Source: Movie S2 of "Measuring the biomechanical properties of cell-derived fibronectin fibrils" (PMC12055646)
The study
Human adipose-derived mesenchymal stem cells (ASC52telo) assemble fibronectin (FN) fibrils on the tops of PDMS micropillars, generally for 24 h. The cells are removed with a detergent buffer, leaving fibrils suspended between neighbouring pillars, whose mechanics are tested with optical tweezers.

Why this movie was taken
It illustrates the pulling assay. A polystyrene bead coated with anti-FN antibody is attached to a fibril, as near its centre as possible, and held in a single optical trap that is moved perpendicular to the fibril. The standard test is 1 µm/s to 1.5 µm, a 10 s hold and a return at the same speed, repeated nine times; whether this clip follows it is not stated. Single greyscale panel. The supplement calls it a fluorescence movie, but the main text calls the related stills phase contrast, so the imaging mode is unsure. The red and blue lines were added as position references. No clock or scale bar; frame interval not given.

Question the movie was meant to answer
What happens to the bead and the fibril when the trap is moved?

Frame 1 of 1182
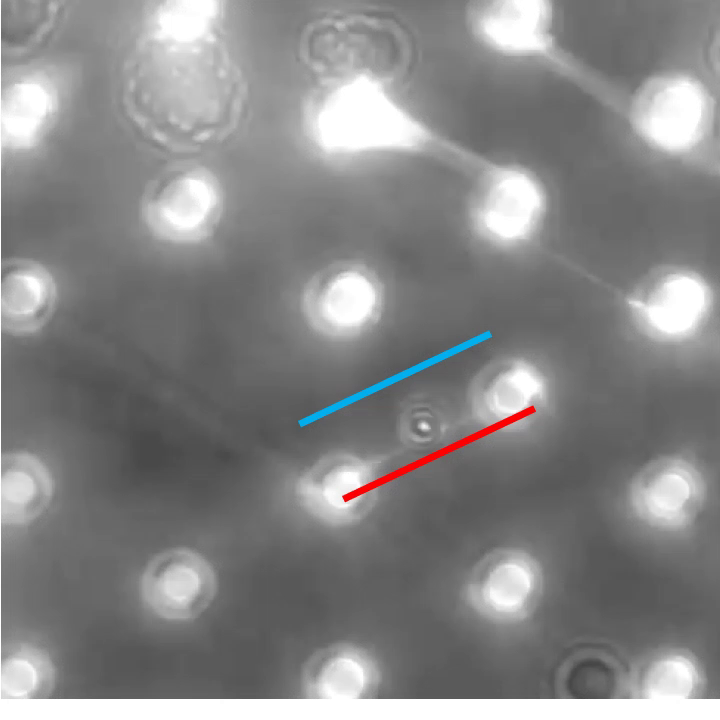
Fibronectin fibrils, the extracellular cables that stem cells built across these pillar tops, now hang between neighbouring posts without the cells that made them. In living cultures, integrins coupled to contractile actomyosin pull on bound fibronectin dimers, exposing cryptic sites that let the molecules join into insoluble, multimeric fibrils. With the cells extracted, any resistance should come from the fibril and its anchorages: straightening of slack, extension of molecules, perhaps domain unfolding or slippage between molecules, plus any bending of the soft pillars.

The tested fibril is a faint strand visible on both sides of the antibody-coated bead, reaching toward the two flanking pillars, so it appears continuous and anchored at both ends. The bead sits near mid-span, where a sideways pull should load both arms about equally. It lies slightly to one side of the pillar-to-pillar line, which could mean side attachment or a small existing deflection; one frame cannot tell, nor show whether the fibril carries pre-tension. Elsewhere, bridges range from a thin thread to a thick band flaring onto its pillar, so assembly was uneven. The rounded, textured bodies nearby are probably cell remnants.

Moving the trap will ask whether the bead stays bound, how far the fibril yields and whether it recovers.

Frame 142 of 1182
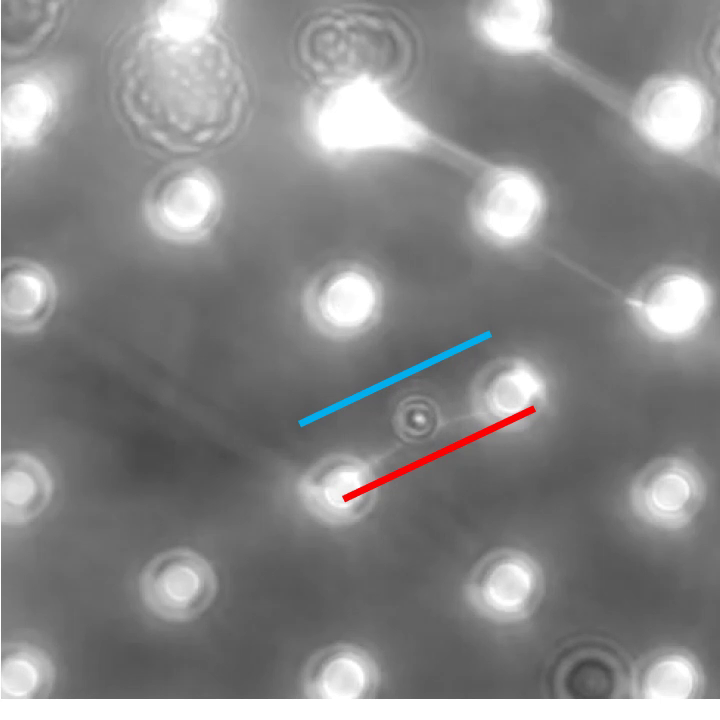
The fibronectin fibril has been pulled sideways once and is already being let back, without letting go of the bead or its pillars. The bead first drifts slightly toward the pillar-to-pillar line, probably the end of an earlier return, then turns and moves steadily outward, roughly at right angles to the strand. It reaches its farthest point near frame 115, after a stroke of about 9% of the distance between the two pillars. Both arms follow, turning the fibril into a shallow V with its apex at the bead. Force therefore passes from the antibody bond into both arms, which supports the earlier reading of a continuous, doubly anchored fibril.

Neither flanking pillar visibly bends, so most of the extra path length probably comes from the fibril itself: slack taken up first, then molecular extension. Domain unfolding is possible but cannot be seen here. The arms look crisper when loaded, perhaps from tension, but other bridges sharpen too, so image quality contributes.

By the end, the bead has given back about a quarter of its stroke at much the same speed as it went out. This is the start of a real return, with no long hold at the peak.

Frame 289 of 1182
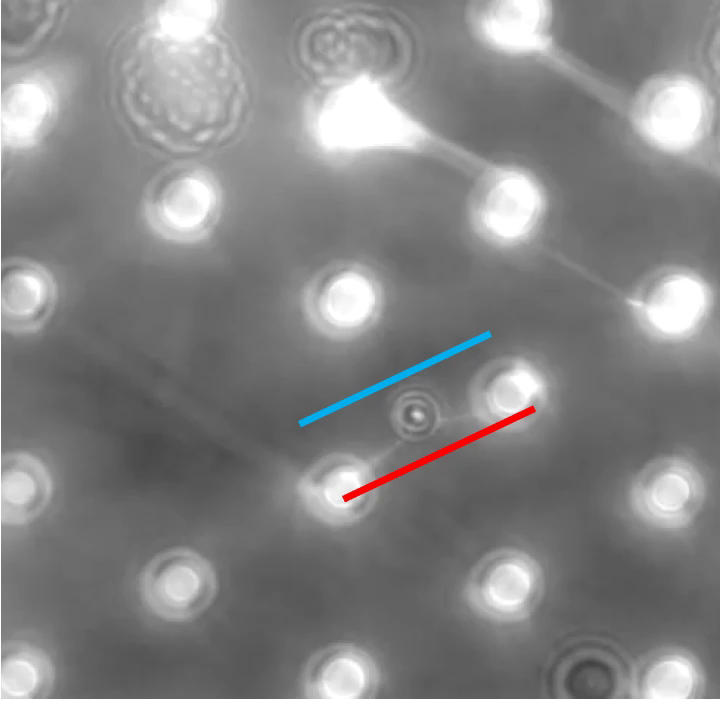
The fibronectin fibril has gone through a full unloading and is now stretched a second time, still holding the bead and both pillars. The bead moves back toward the pillar-to-pillar line until about frame 204, reaching the same closest approach as before the first stretch, and the V flattens until the two arms nearly line up along the bead's side. It turns there without a long pause and moves outward again at the same pace, ending at about the height of the first peak.

The fibril shortens its path as the bead comes back, without obvious sagging in its faint arms, which is consistent with elastic recoil, probably of extended molecules. The trap also steers the bead, however, so the return alone does not prove recovery, and slack could be hidden out of focus. The second stretch shows that the antibody bond and anchorages survived the first. With neither flanking pillar visibly bending, the fibril still seems to take up most of the deformation. Whether it has softened cannot be judged without force.

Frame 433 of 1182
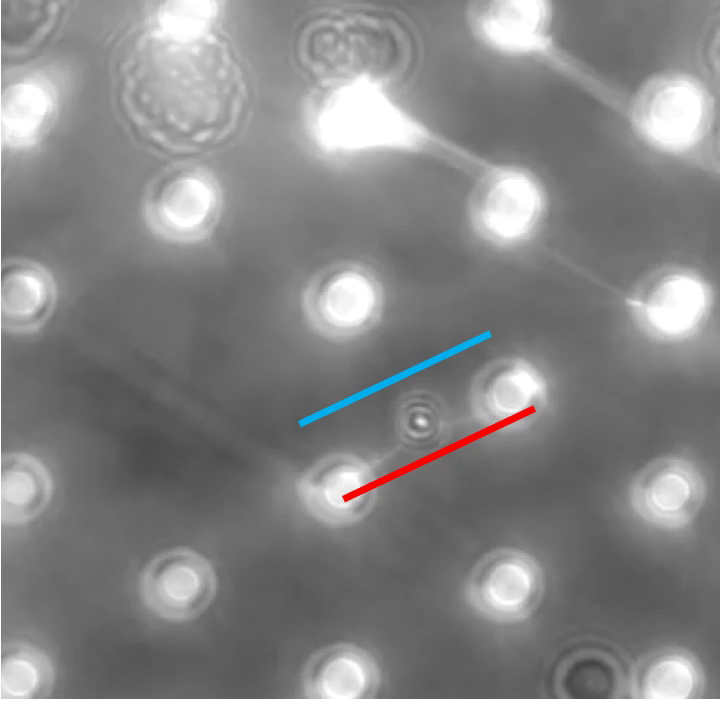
The fibronectin fibril goes through a second unloading and begins a third stretch, with its links to the bead and both pillars still intact. From its most loaded shape, the bead moves evenly back toward the pillar-to-pillar line, turns near frame 386 at the same closest approach as before, and has regained roughly half the distance by the end. The fibril is therefore only partly reloaded, and no long pause is evident at either extreme.

Both arms shorten together as the bead returns, again without visible sag, as expected if stretched molecules recoil. At its closest approach the strand is nearly straight and passes along the bead's side, so the bead's remaining offset probably reflects where it is bound rather than lingering sideways load. Tension along a straight strand could still be present and would not show.

Repeated survival makes progressive tearing or detachment unlikely so far, though small slippage between molecules could go unseen. The bead's rings change in the same way on each return, so some motion may be vertical and linked to load; faint arms therefore do not show thinning or damage.

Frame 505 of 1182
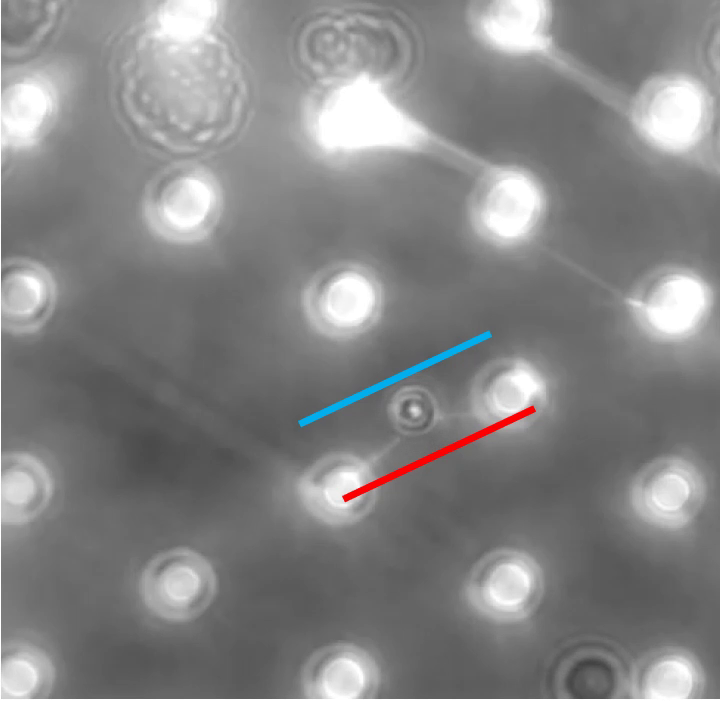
The fibronectin fibril is carried deeper into its third stretch, and farther than in either earlier one, lengthening smoothly without an abrupt give. The bead moves away from the pillar-to-pillar line at an even pace, passes the level at which the first two strokes turned back, and ends with a stroke about a third larger, near 11-12% of the pillar spacing. The speed is unchanged, so the trap was probably set to travel farther, rather than the fibril having yielded.

Both arms steepen into a sharper V, with no plateau or jump. A large rupture between fibronectin molecules, or sudden loss of an anchorage, should have made the bead lurch or one arm collapse. Smaller slips or scattered domain unfolding could still hide within this steady motion, especially as the trap sets its pace.

The bead travels almost perpendicular to the fibril, and a bright speck on the strand keeps its place just beside it, so it is not visibly sliding. The arms look straighter and clearer, as expected under greater tension. The bead's rings change while the pillars look almost unchanged, so the bead probably also shifts vertically.

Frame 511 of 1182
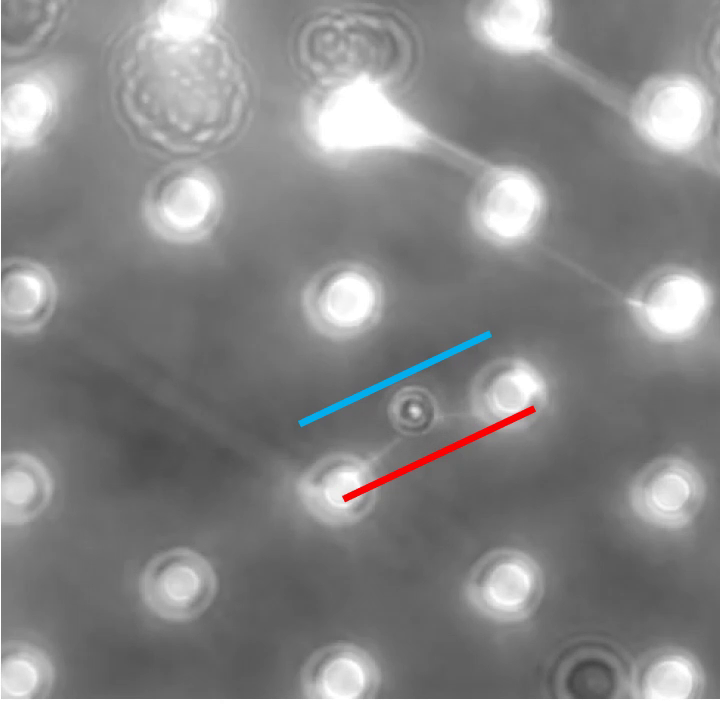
The fibronectin fibril stays loaded in its sharp V with no measurable further stretch. The bead holds essentially the same place off the pillar-to-pillar line, both arms keep their angles and remain joined to it, and neither flanking pillar shifts. The steady outward motion of the third stretch has therefore paused, at least over these few frames. This could be the start of a hold or simply the turning point before a return, and the interval is too short to tell which.

At fixed extension, a viscoelastic fibril could still relax internally, as fibronectin molecules slip past one another or domains unfold, lowering tension without changing its visible shape. That remains a possibility, because an unmoving bead gives no force reading here. What the frames do show is that the antibody bond and both anchorages bear the load without sudden failure.

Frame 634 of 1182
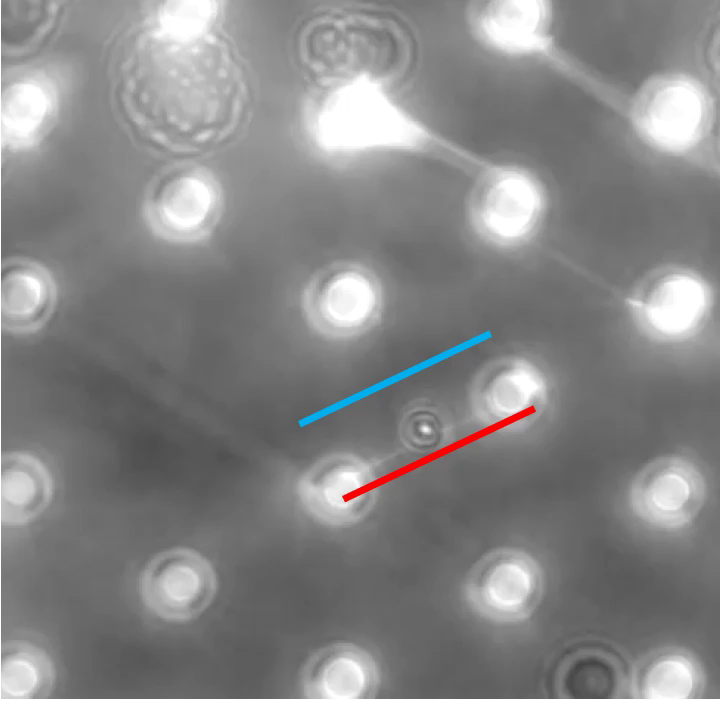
The fibronectin fibril unloads for a third time, shortening smoothly as the bead returns toward the pillar-to-pillar line. The return is under way almost at once, so the pause noted last time was a turning point rather than a long hold, leaving little time for stress relaxation at full stretch. The bead retraces its outward path at nearly right angles to the fibril and at the same even pace, then rests briefly at its closest approach, and the sharp V opens until the arms almost line up along the bead's side.

Both faint arms stay attached and look straight, with no loop of slack beside the bead, as expected if extended molecules recoil. The fibril recovers nearly the same shape as after the two smaller strokes, which argues against gross permanent lengthening by the larger one, although the trap steers the return. Sideways load is probably small now, while any tension along the strand would be invisible.

The bead's central spot brightens and its rings change while the pillars look constant, suggesting that it also shifts vertically with load. Force hysteresis or subtle softening could not be seen here.

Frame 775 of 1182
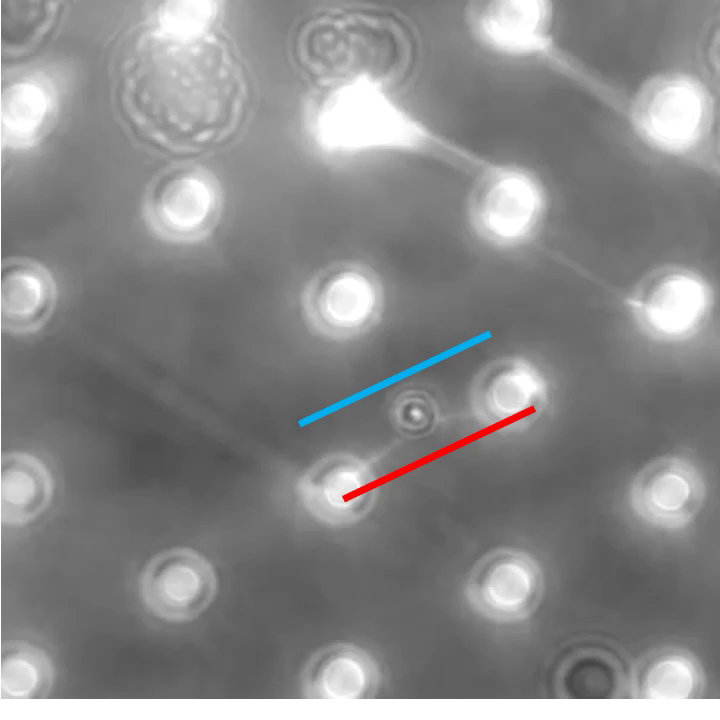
The fibronectin fibril goes through a fourth stretch and has just begun to unload, still bound to the bead and both pillars. The bead moves outward at a nearly even pace, both arms steepen together, and then it slips back by about one step of its outward motion. The fibril therefore spends little time at full extension, so this clip looks more like continuous back-and-forth loading than the standard stretch with a 10 s hold.

Neither arm gives way suddenly or visibly takes more of the lengthening, so the fibril still shares the load along its length. Reversible extension of fibronectin molecules probably dominates, though small slips or unfolding that reverses between cycles would look the same. The bead's rings change as it moves out and begin to revert as it turns back, supporting a small vertical shift linked to load, perhaps because the fibril's pull is not quite level with the trap. Softening still cannot be judged without force.

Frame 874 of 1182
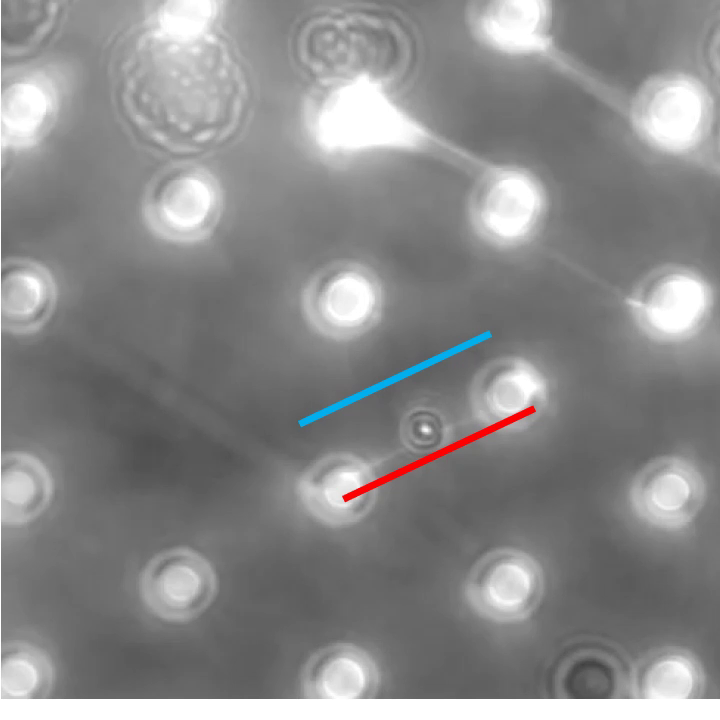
The fibronectin fibril completes a fourth unloading, shortening smoothly while still joined to the bead and both pillars. The bead returns at an even pace, perpendicular to the pillar-to-pillar line, to the same closest approach as before, and the arms flatten from a marked V until they nearly line up.

Judging from the V's geometry, with arms tilted by roughly 14-19 degrees at full stretch, the whole stroke lengthens the fibril by only about 4%. In other work, fibroblasts routinely stretch their fibronectin fibrils two- to three-fold, and buried cysteines in the type III domains become markedly exposed only near 2.5-3 times the relaxed length [PMC4539566]. In thin native fibrils the dimers are extended but mostly not fully straightened [PMC4468872]. Straightening of molecules could therefore accommodate this strain without extensive new unfolding or rupture, though the stretch these cells left in the fibril is unknown. That fits the repeated survival and the absence of visible slack, while the trap still guides the return.

The two arms meet the bead's edge rather than its centre, which favours attachment to the fibril's side.

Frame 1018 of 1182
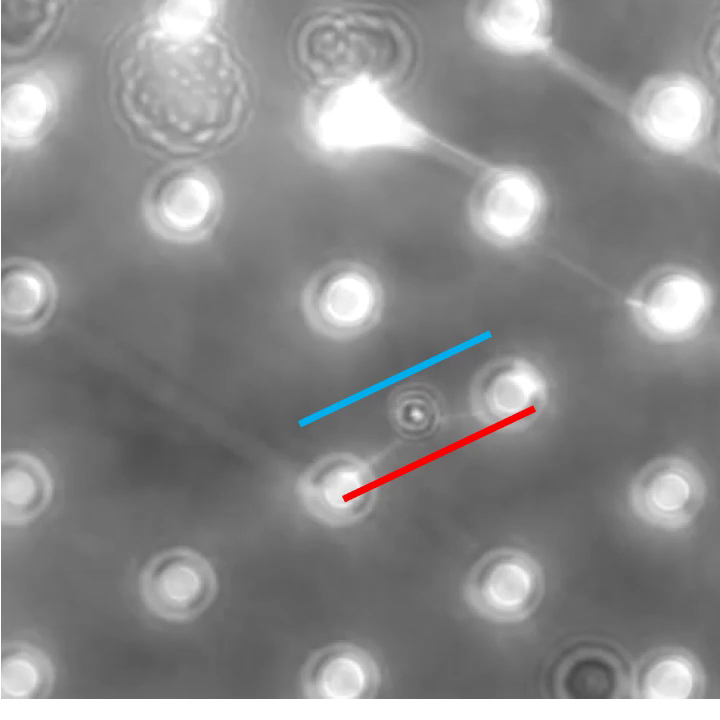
The fibronectin fibril takes a fifth stretch and has just begun to unload, with its links to the bead and both pillars holding. The bead moves outward at a fairly even pace, perpendicular to the pillar-to-pillar line, and both arms steepen into a clear V. It then turns and slips back by about one step, as in the fourth cycle. Again there is no long hold, so little stress relaxation at full extension would be expected.

The fibril accommodates another similar stroke without a sudden give, which fits largely reversible lengthening of its molecules and argues against accumulating gross damage. The trap probably dictates this repeatability, however, and gradual softening would show as falling force rather than a changed path. The pillar with the more clearly visible arm also appears to anchor a broad, blurred strand on its far side. That strand could help brace the pillar, but neither pillar visibly shifts, so bracing is only a possibility.

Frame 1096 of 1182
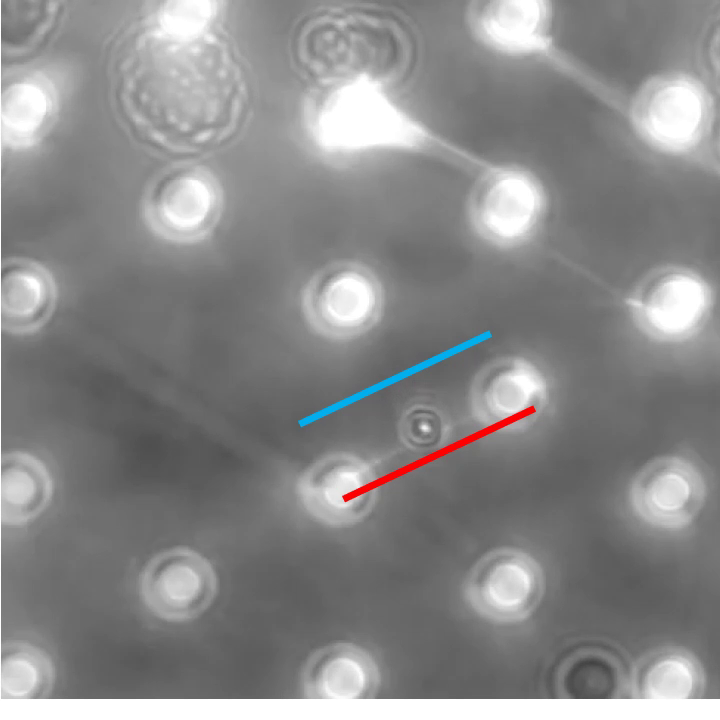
The fibronectin fibril goes through most of a fifth unloading, returning almost to a straight span with the bead and both pillars still attached. The bead returns at the same even pace as in earlier cycles, roughly perpendicular to the pillar-to-pillar line, and ends with about a tenth of its stroke still to go. Both arms flatten together without a visible loop of slack.

The faint arms now nearly line up with each other and pass along the bead's side, strengthening the case for side attachment. Sideways load is therefore probably small here. A taut, straight strand could still carry pre-tension along its length, inherited from the cells that pulled it out, but its shape alone cannot show this.

Recovering this shape after repeated strokes, including three larger ones, fits elastic recoil of modestly extended molecules, with little lasting lengthening. Reversible unfolding or slow softening remains possible, since the trap guides the bead and no force is shown.

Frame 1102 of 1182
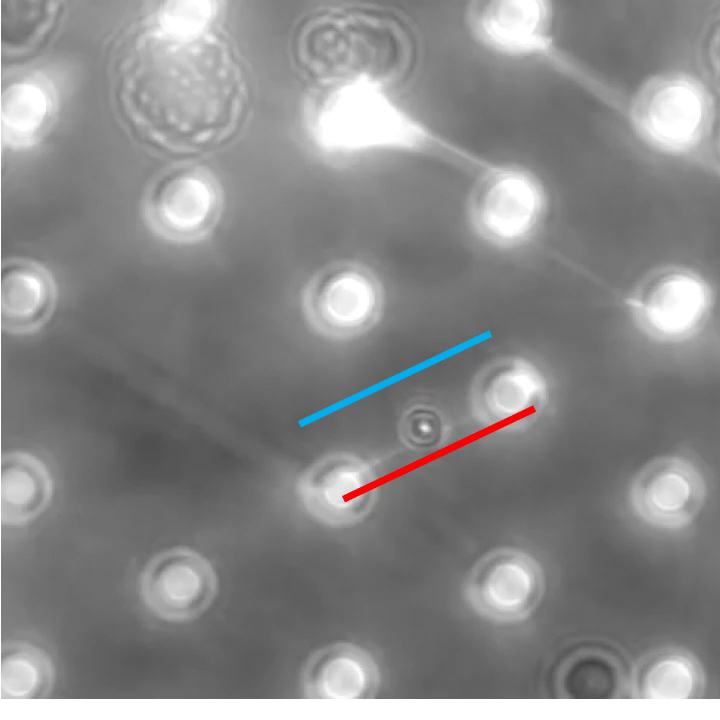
The fibronectin fibril cannot be seen to do anything over these few frames, because they repeat a single recorded image. It is held near its least-deflected shape, with the bead at its side and both faint arms still reaching their pillars, slightly short of the closest approach reached in earlier returns. Whether the fifth unloading went on to finish, or paused here, is therefore not shown.

The lack of sagging or creep carries no weight: slow recovery after recoil, such as stretched molecules refolding or settling back, would need new images to appear. The same holds for the nearby rounded bodies, whose unchanged outline says nothing here about whether they are inert.

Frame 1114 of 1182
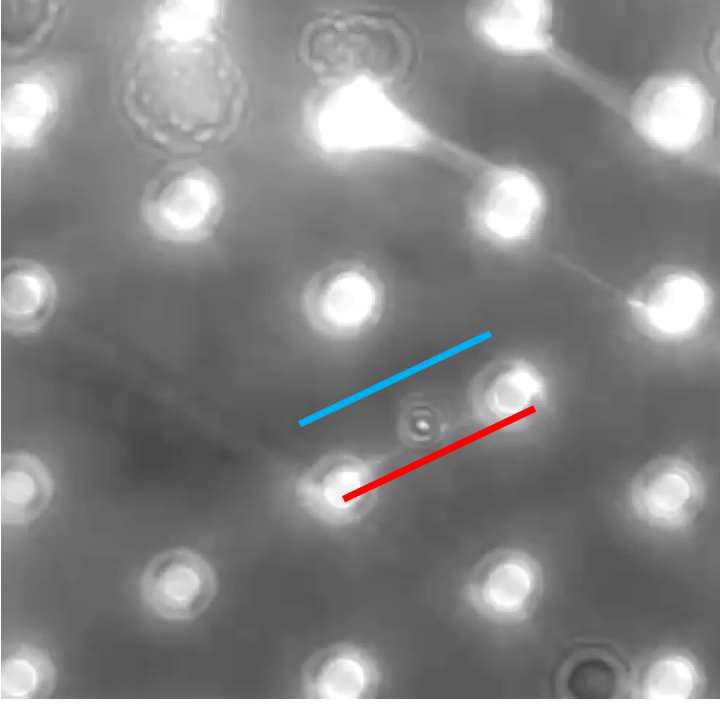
The fibronectin fibril is not shown starting a sixth stretch. The recording of the fifth return breaks off, and the movie jumps to a frozen image that matches its own opening, with the bead a little farther from the pillar-to-pillar line than in the last image. The apparent outward step is a cut, so it carries no information about loading.

In this still, the strand runs nearly straight past the bead's side to both pillars, as it did near the opening of the movie. The bead sits where it would have been about one step before the first frame, so the still probably comes from the end of an earlier return.

The softer look of the bead's rings, pillar edges, broad strand and remnants arrives with the same cut and should not be read as fibril thinning, remnant shrinkage or load-linked bead motion. The last real evidence about the fibril is therefore the nearly completed fifth unloading, with the bond and both anchorages intact.

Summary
Stem cells use integrins and contractile actomyosin to stretch fibronectin and join it into insoluble fibrils [PMC8189481]. Here the cells are extracted, so the suspended fibril, its anchorages and the soft pillars supply the passive resistance.

At frame 1 the bead is finishing a return, and the fibril is near its straightest shape. The trap then pulls it into a V and lets it flatten five times. The stretches peak near frames 115, 295, 507, 750 and 991, and the returns between them end near 204, 386, 628 and 870. The last three strokes are about a third larger than the first two (about 11-12% against 9% of the pillar spacing) at the same speed. The fifth return is nearly complete when real recording ends at about frame 1102; the rest is a frozen image matching the opening, not a sixth stretch.

Throughout, the bead and both anchorages hold. The fibril lengthens by only about 4% in the larger strokes, so reversible extension of fibronectin molecules is the likeliest response, although domain unfolding and tension are not visible.

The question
The movie answers the question clearly for motion and partly for mechanics. When the trap moves, the bead moves roughly perpendicular to the fibril, and both arms follow it into a V; compare frame 634, nearly straight, with frame 991, strongly deflected. They return together in four complete cycles and most of a fifth (frames 874 and 1096), without visible rupture, detachment, sliding or slack. Neither flanking pillar measurably shifts with load, so the fibril probably takes most of the deformation. The larger strokes leave the unloaded shape unchanged.

Recovery looks elastic, but the trap also guides the return. Without force, time or scale, the movie cannot give stiffness, hysteresis, relaxation or softening. The bead turns back at once at each peak, so the standard 10 s hold is not evident.

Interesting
First, the bridges differ greatly, from a thin thread to a thick band flaring onto its pillar (frame 1). The difference is clear; its cause is not. Cells may have bundled fibrils or pulled some spans harder. Imaging assembly live with labelled fibronectin and pillar deflection, then testing each bridge, would relate traction and thickness to stiffness.

Second, the bead appears bound to the fibril's side: when unloaded, the strand runs nearly straight past its edge. Its rings also change with load, in the same way each cycle, while the pillars stay similar (frames 634 and 1018). Pulling may therefore also tilt, twist or lift the bond. I am fairly confident of side attachment, less so of vertical motion. Three-dimensional tracking of a bead with a fiducial mark would test this.

Third, rounded, textured bodies persist, one beside the flared band. They may be incompletely extracted cells, which could leave residual adhesions or tension on nearby fibrils. My confidence is low; staining for DNA, membrane, actin and integrin, and comparing fibrils near and far from them, would tell.

